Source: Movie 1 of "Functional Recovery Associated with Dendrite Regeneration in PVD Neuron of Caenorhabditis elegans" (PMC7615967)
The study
The authors cut the axon or dendrites of PVD, a sensory neuron linked to harsh touch and body posture, with a femtosecond laser, then test the worms' behaviour at later times.

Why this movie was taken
It illustrates the harsh touch assay in an uninjured worm. A freely moving Day 1 adult, labelled "Wildtype", is on an NGM agar plate under a stereoscope. In this assay the worm is prodded near the vulva with a 0.15 mm platinum wire pick. Single panel, transmitted light, no fluorescent marker shown. The red dot is an added mark; in the matching figure it shows where the touch was made. Captured at 15 frames/s and played at 30 frames/s, according to the caption. The printed clock runs from 00:04 to 18:24 s, probably seconds and hundredths; this does not fit 133 frames at 15 frames/s, so timing is uncertain. Printed scale bar 500 µm (the matching figure gives 1 mm for its bar).

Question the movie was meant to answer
How does the worm's movement compare before and after the touch?

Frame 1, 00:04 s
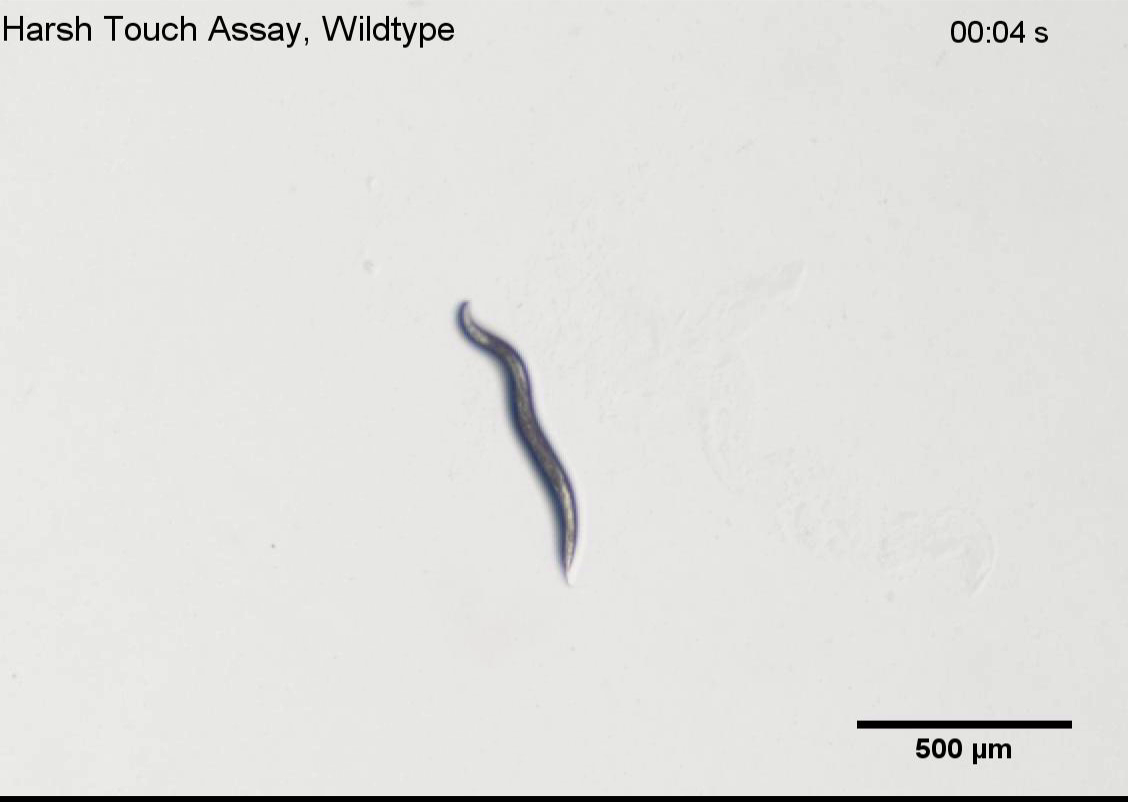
A Day 1 adult *C. elegans* moves by passing bends along its body: motor neurons in the ventral nerve cord excite muscle on one side while GABAergic neurons relax the other, and the pressurised, elastic cuticle turns these contractions into thrust against the agar. Two PVD neurons, one on each side, spread branched dendrites beneath the skin over most of the body behind the head. Other work shows that PVD senses harsh touch through DEG/ENaC channels, senses body bending, and sends its axon into the ventral cord to contact command interneurons such as PVC and AVA, which favour forward and backward movement respectively. The prod near the vulva will test whether this pathway changes locomotion, although a hard poke can also excite the gentle-touch neurons, so the response need not be PVD's alone.

For now the worm is in its baseline state, with neither pick nor touch mark present. It holds shallow, alternating bends along the trunk and a sharper hook at one end, probably the head, since the opposite end tapers to a fine, clear tip like a tail. This posture fits ordinary crawling with intact muscle coordination, but one frame cannot show its direction or speed, or whether it is paused.

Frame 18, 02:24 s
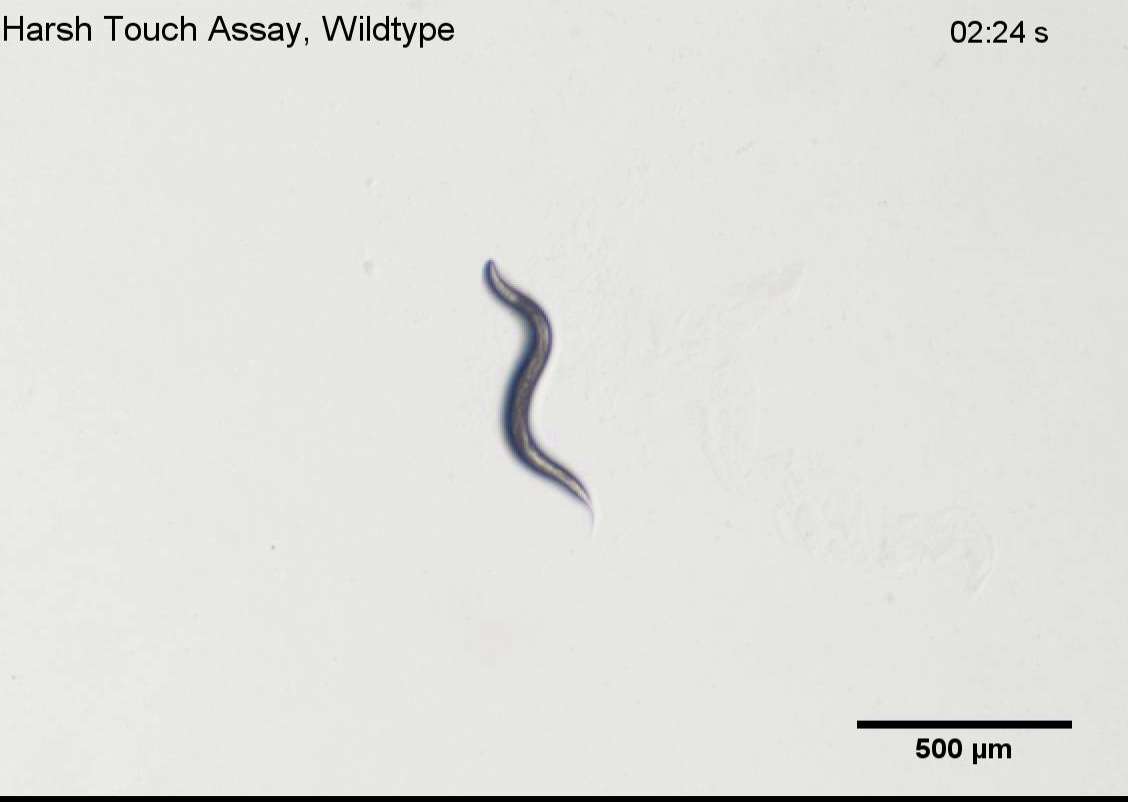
The worm is crawling forward before any touch, driving itself with bends that start at the head and pass toward the tail. The head swings across to one side and then back, and the bend it leaves in the neck moves through the midbody to the rear while a new, opposite bend forms behind the head. This confirms the earlier head assignment, since the hooked end leads and the clear tail trails.

The start is slow: the tail barely shifts until about 01:12, then the whole body advances, about one-sixth of a body length overall. The early head swing probably steers or restarts the wave before enough of the trunk is bent to push effectively against the agar. In other work, AVB interneurons and B-type motor neurons drive forward crawling, with stretch feedback passing each bend backward. PVD may also be sensing these bends, but its activity is not visible here.

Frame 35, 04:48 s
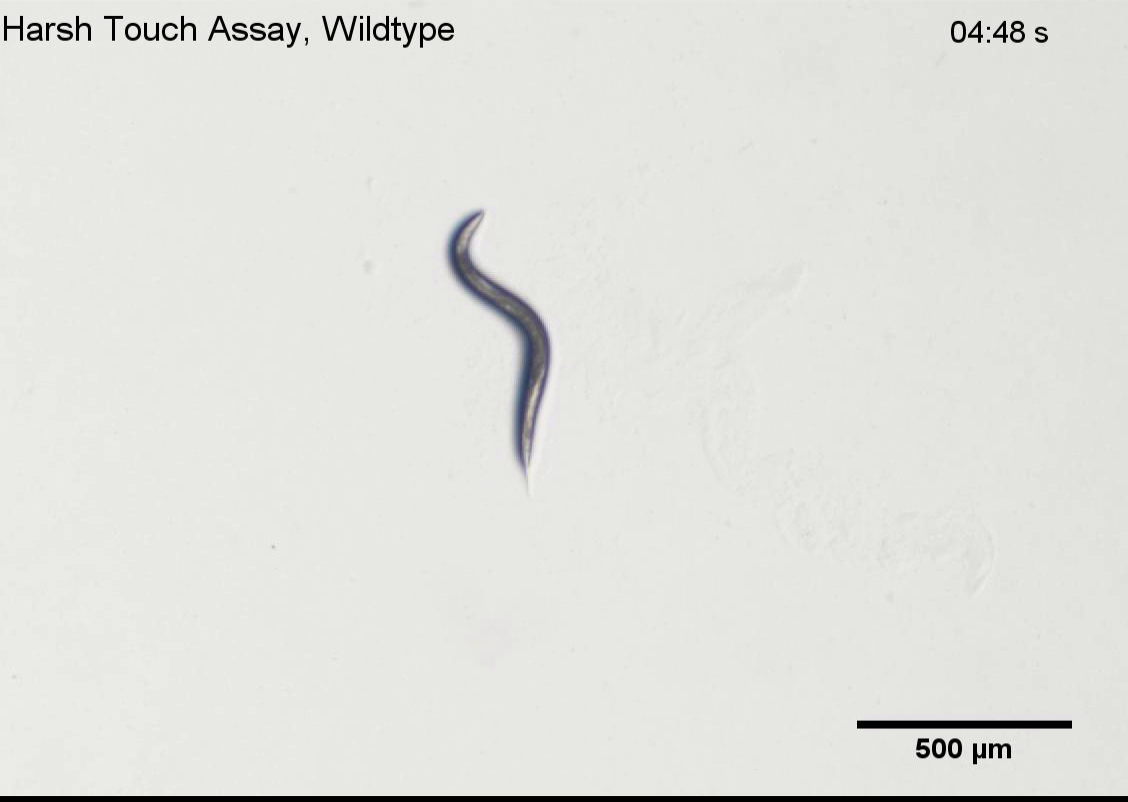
The worm is still crawling forward untouched, and one undulation cycle takes about 1.8 clock seconds, so this extends the pre-touch baseline. The bend behind the head travels down the trunk and fades near the tail, and by 04:48 a new bend on the same side has taken its place. Wave direction never reverses, so the forward circuit probably stays in control.

Progress is uneven. The worm creeps forward until about 03:16, then the head bends sharply to one side, deepest near 03:56, while the rear trunk straightens and the tail barely moves. Head advance resumes as the head swings back and the new bend enters the midbody. This supports the earlier idea that a straight trunk gives little thrust. The bends also slide backward over the agar instead of staying fixed as the body follows through them, so part of the muscle work is lost to slip. The net gain is again only about one-sixth of a body length, a slow baseline for judging the response to touch.

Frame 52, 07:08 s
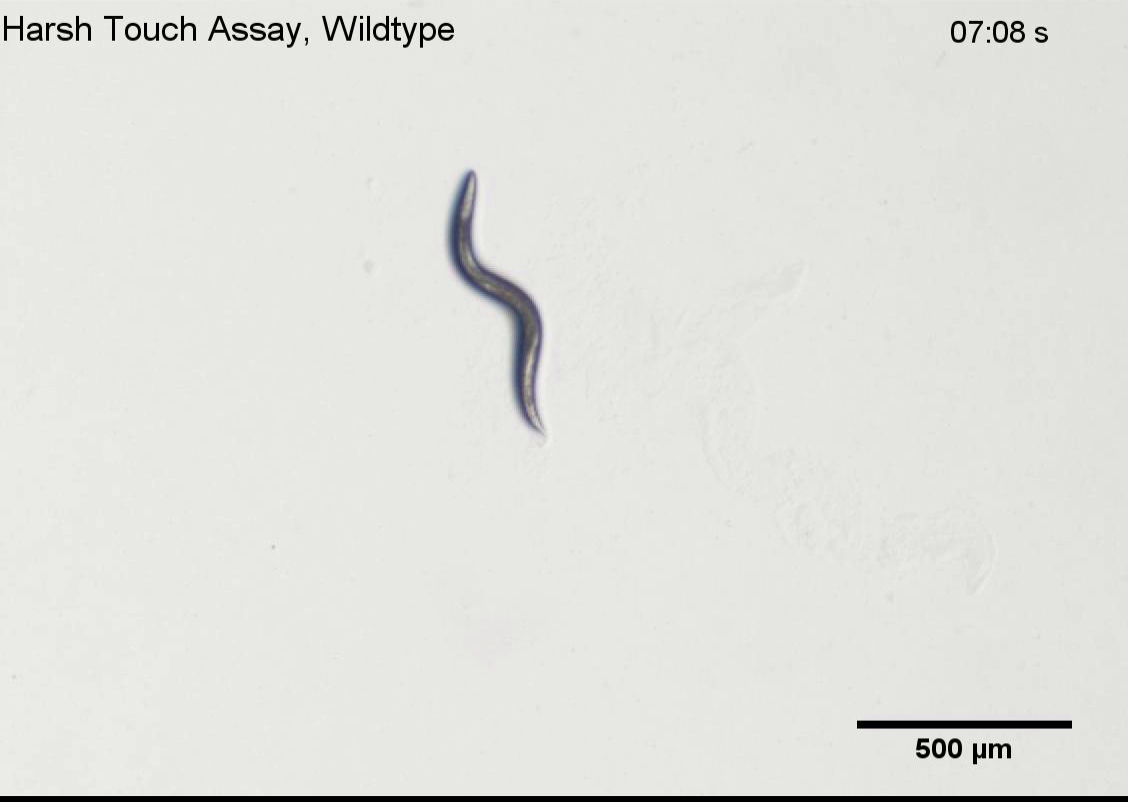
The worm switches from forward to backward locomotion with no pick or touch mark in view, so this looks like a spontaneous reversal. Until about 05:56 bends still pass toward the tail: the tail advances by about one-sixth of a body length while the head swings across and leaves a deep bend in the neck. Around 06:20 the trunk nearly holds its posture as the head tip flicks back. The same trunk bends then travel toward the head, retracing their earlier positions, and a new bend forms at the tail.

Backing has only just begun: by 07:08 the trunk has slid back by a little under one-tenth of a body length, and the larger head movement is mostly a sideways swing. In other work, AVA, AVD and AVE interneurons drive A-type motor neurons during reversals, while AVB and B-type output falls; a similar switch probably occurred here. Vibration or an air current could also have triggered it. The baseline therefore includes direction changes, so a change of direction after the prod would not alone prove a touch response.

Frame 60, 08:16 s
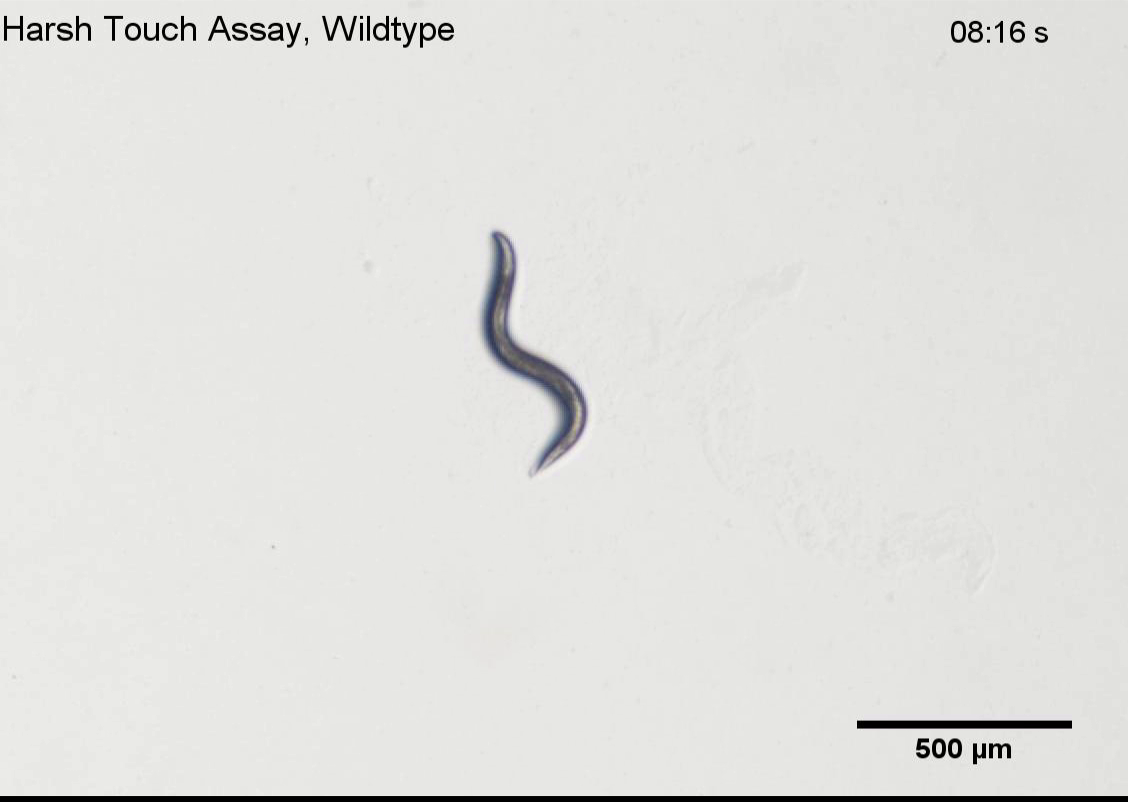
The worm is now in sustained reversal, backing tail-first still untouched, which confirms the switch seen just beginning at 07:08. The bend in the neck runs off the head, the opposite bend follows from midbody into the neck, and the next bend moves up from the rear into midbody while a fresh one forms at the tail. The head swings widely to one side near 07:44, then draws back in line as the body retreats by about one-fifth of its length.

About two-thirds to three-quarters of an undulation passes in 1.1 clock seconds, so a full cycle takes about 1.5, moderately faster than the forward cycle of about 1.8. The trunk still gains only about two-fifths of the distance each bend travels along it, as in forward crawling, so slip persists. A-type motor neurons, which in other work can generate backward rhythm themselves, are probably driven by AVA. With no prod in view, this fits a spontaneous reversal, though an unseen disturbance remains possible. Backing therefore also belongs to this worm's pre-touch range.

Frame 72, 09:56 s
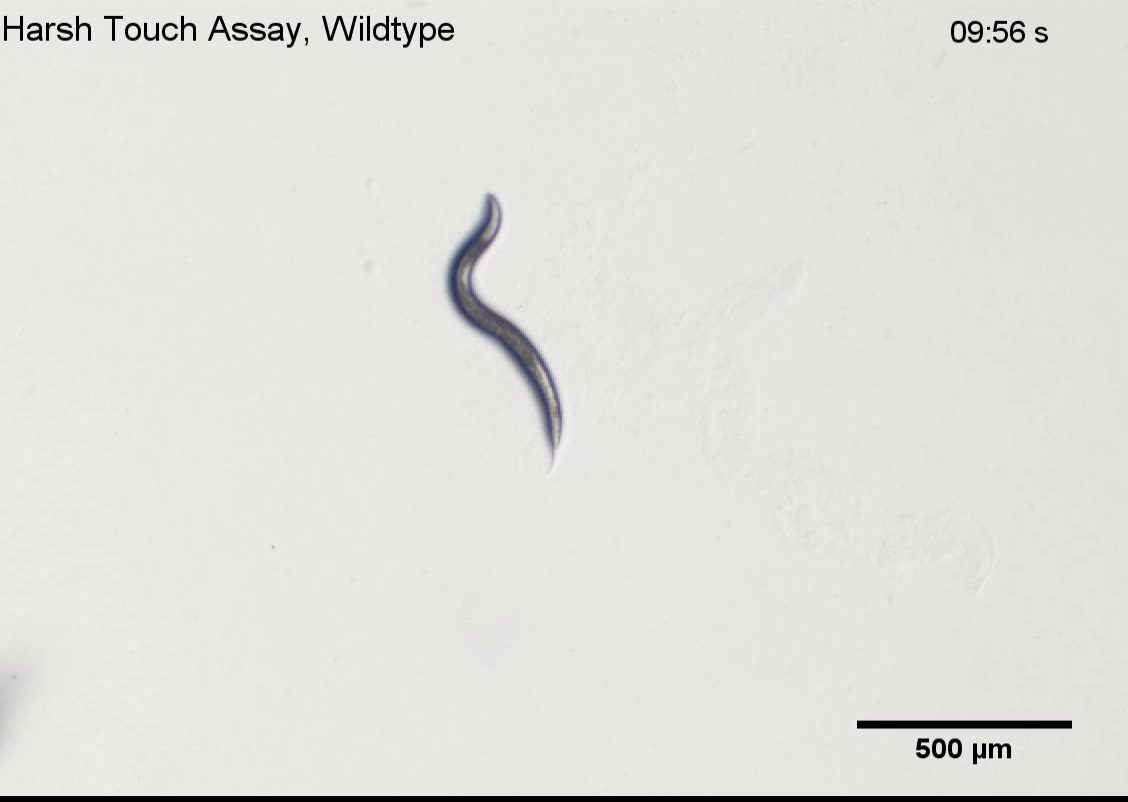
The worm ends its reversal and returns to forward crawling before any touch. By 08:32 its head has swung into a deep bend; the trunk bends then travel tailward instead of headward. The neck bend reaches the rear trunk by 09:56, while the head curls the other way at 09:04 and leaves a new, opposite bend in the neck. The command balance has probably shifted from AVA-driven A-type output back to AVB and B-type motor neurons.

The head gains roughly one-eighth of a body length, but the tail mostly shifts sideways as the rear straightens, so thrust is again modest. The heading changes little: the head swing never tightens into an omega turn, as in other work where short reversals often end without one.

The blurred shadow entering at 09:56 is probably the approaching pick, still nearly two body lengths away. Forward crawling resumed before it appeared, making it an unlikely trigger, and gives the immediate pre-touch baseline.

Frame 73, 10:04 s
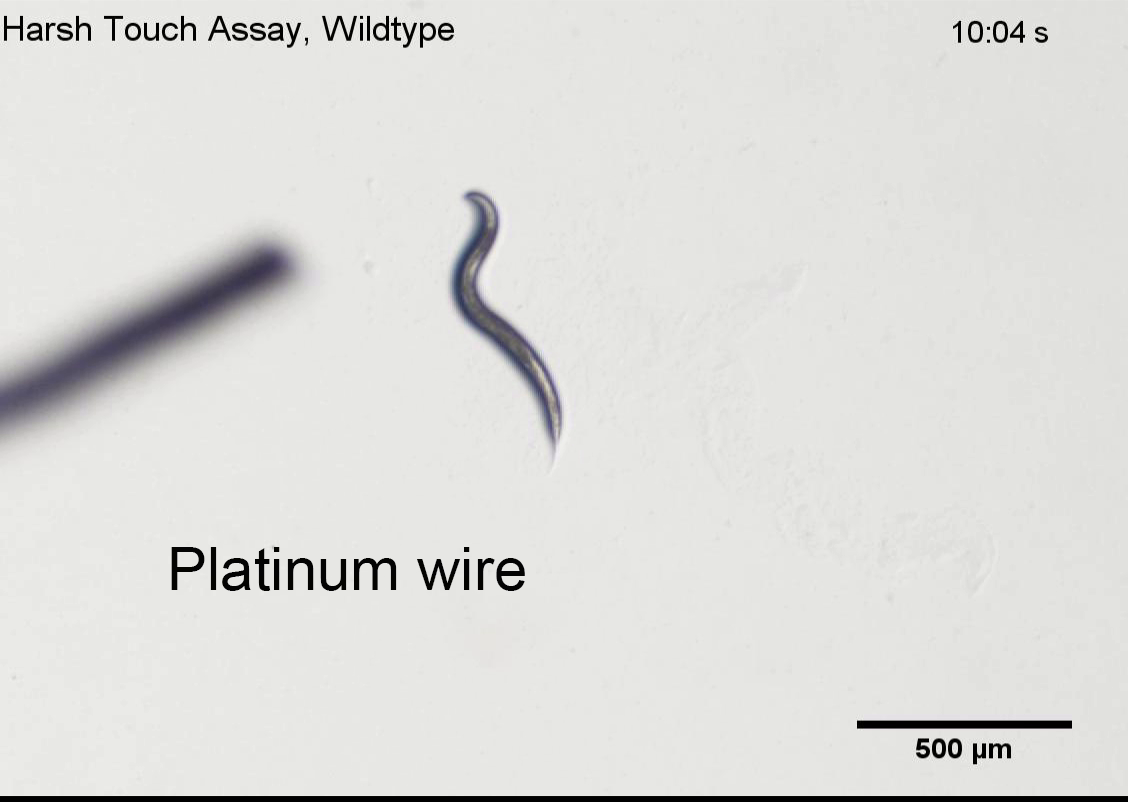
The worm continues its untouched baseline, and its head curls more tightly toward the side from which the platinum wire is approaching. The tail and rear trunk hardly move, and the large neck bend stays nearly in place, so the change is mainly in the head and anterior neck over less than a clock second. Head and neck motor neurons are probably deepening the same opposite bend that was starting behind the head at 09:56, as expected in forward crawling. The interval is too short to show that bend travelling.

The label confirms that the earlier shadow was the pick. Its tip is still about half a body length away and out of focus, probably above the agar, so PVD has no contact to report yet. A response to air movement or vibration cannot be excluded, but this head had made similar swings before the wire appeared, and neither reversal nor acceleration is evident.

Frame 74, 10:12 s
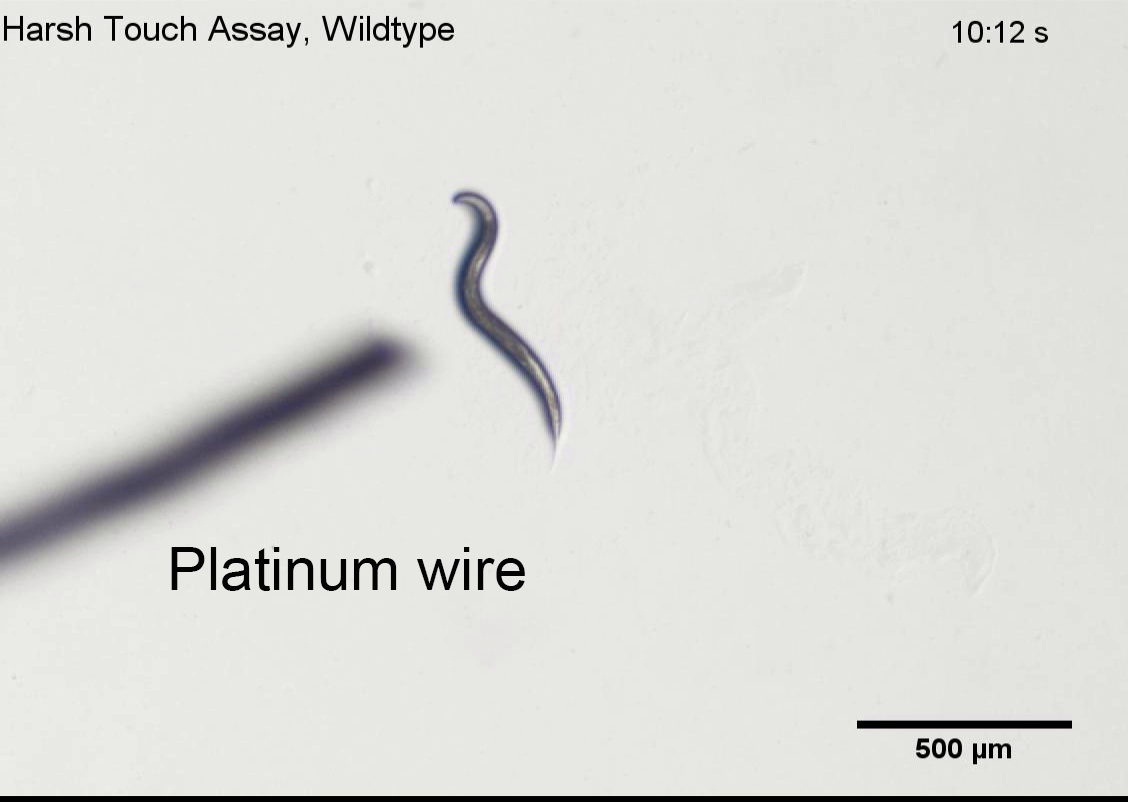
The worm keeps crawling forward without being touched, and its head bend deepens a little further toward the wire's side. The head tip curls round while the neck bend, rear trunk and tail hold nearly the same places, so head and neck muscles on the inside of the curve are probably still shortening as part of the swing that began before the wire came close. The step is too brief to show the bend passing into the trunk or to measure speed.

The pick has moved tailward along the worm and now sits beside the middle of the trunk, roughly a quarter to a third of a body length away. It is still blurred and so probably above the agar. The midbody is where the vulva lies and where PVD dendrites would be pressed, but the cuticle shows no dent and the body no recoil. The command circuit therefore probably remains in its forward state, with no sign that the wire's nearness alone changes it.

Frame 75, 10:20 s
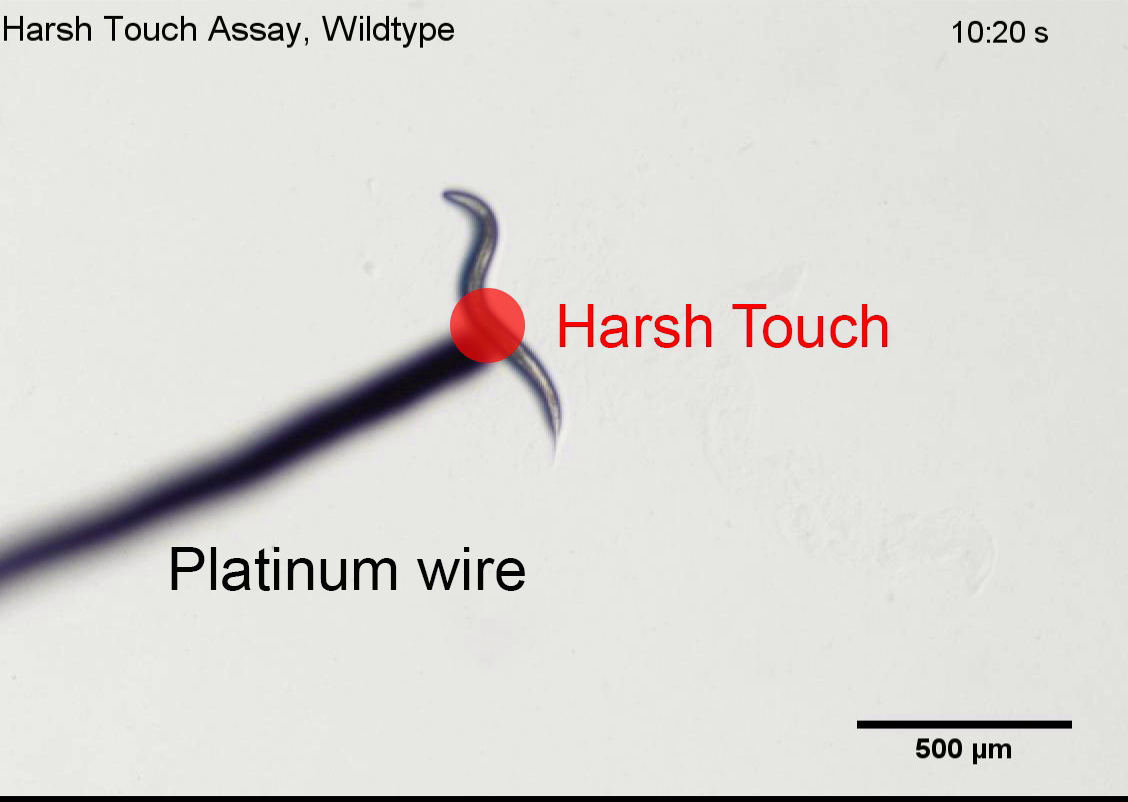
The worm now receives the prod: the platinum wire has dropped toward its focal plane and reaches the trunk at the marked spot, near midbody where the vulva lies. Pressing here probably stretches the cuticle and epidermis over PVD's fine dendrites. In other work this opens mechanosensitive channels containing MEC-10 and DEGT-1, and the depolarised neuron signals through its axon to command interneurons. Posterior gentle-touch neurons such as PLM could be excited as well.

No locomotor response is clear yet, because the forward program simply carries on. The sharpest part of the head bend has moved back from the head tip toward the neck, so the tight hook opens into a straighter reach, as expected when a forward wave leaves the head. The rear trunk and tail creep on by only about one-hundredth of a body length, neither retreating nor accelerating. The far flank of the midbody is not pushed aside. The wire covers the near flank and its tip is still soft in focus, so any dent is hidden and the force and exact moment of contact stay uncertain.

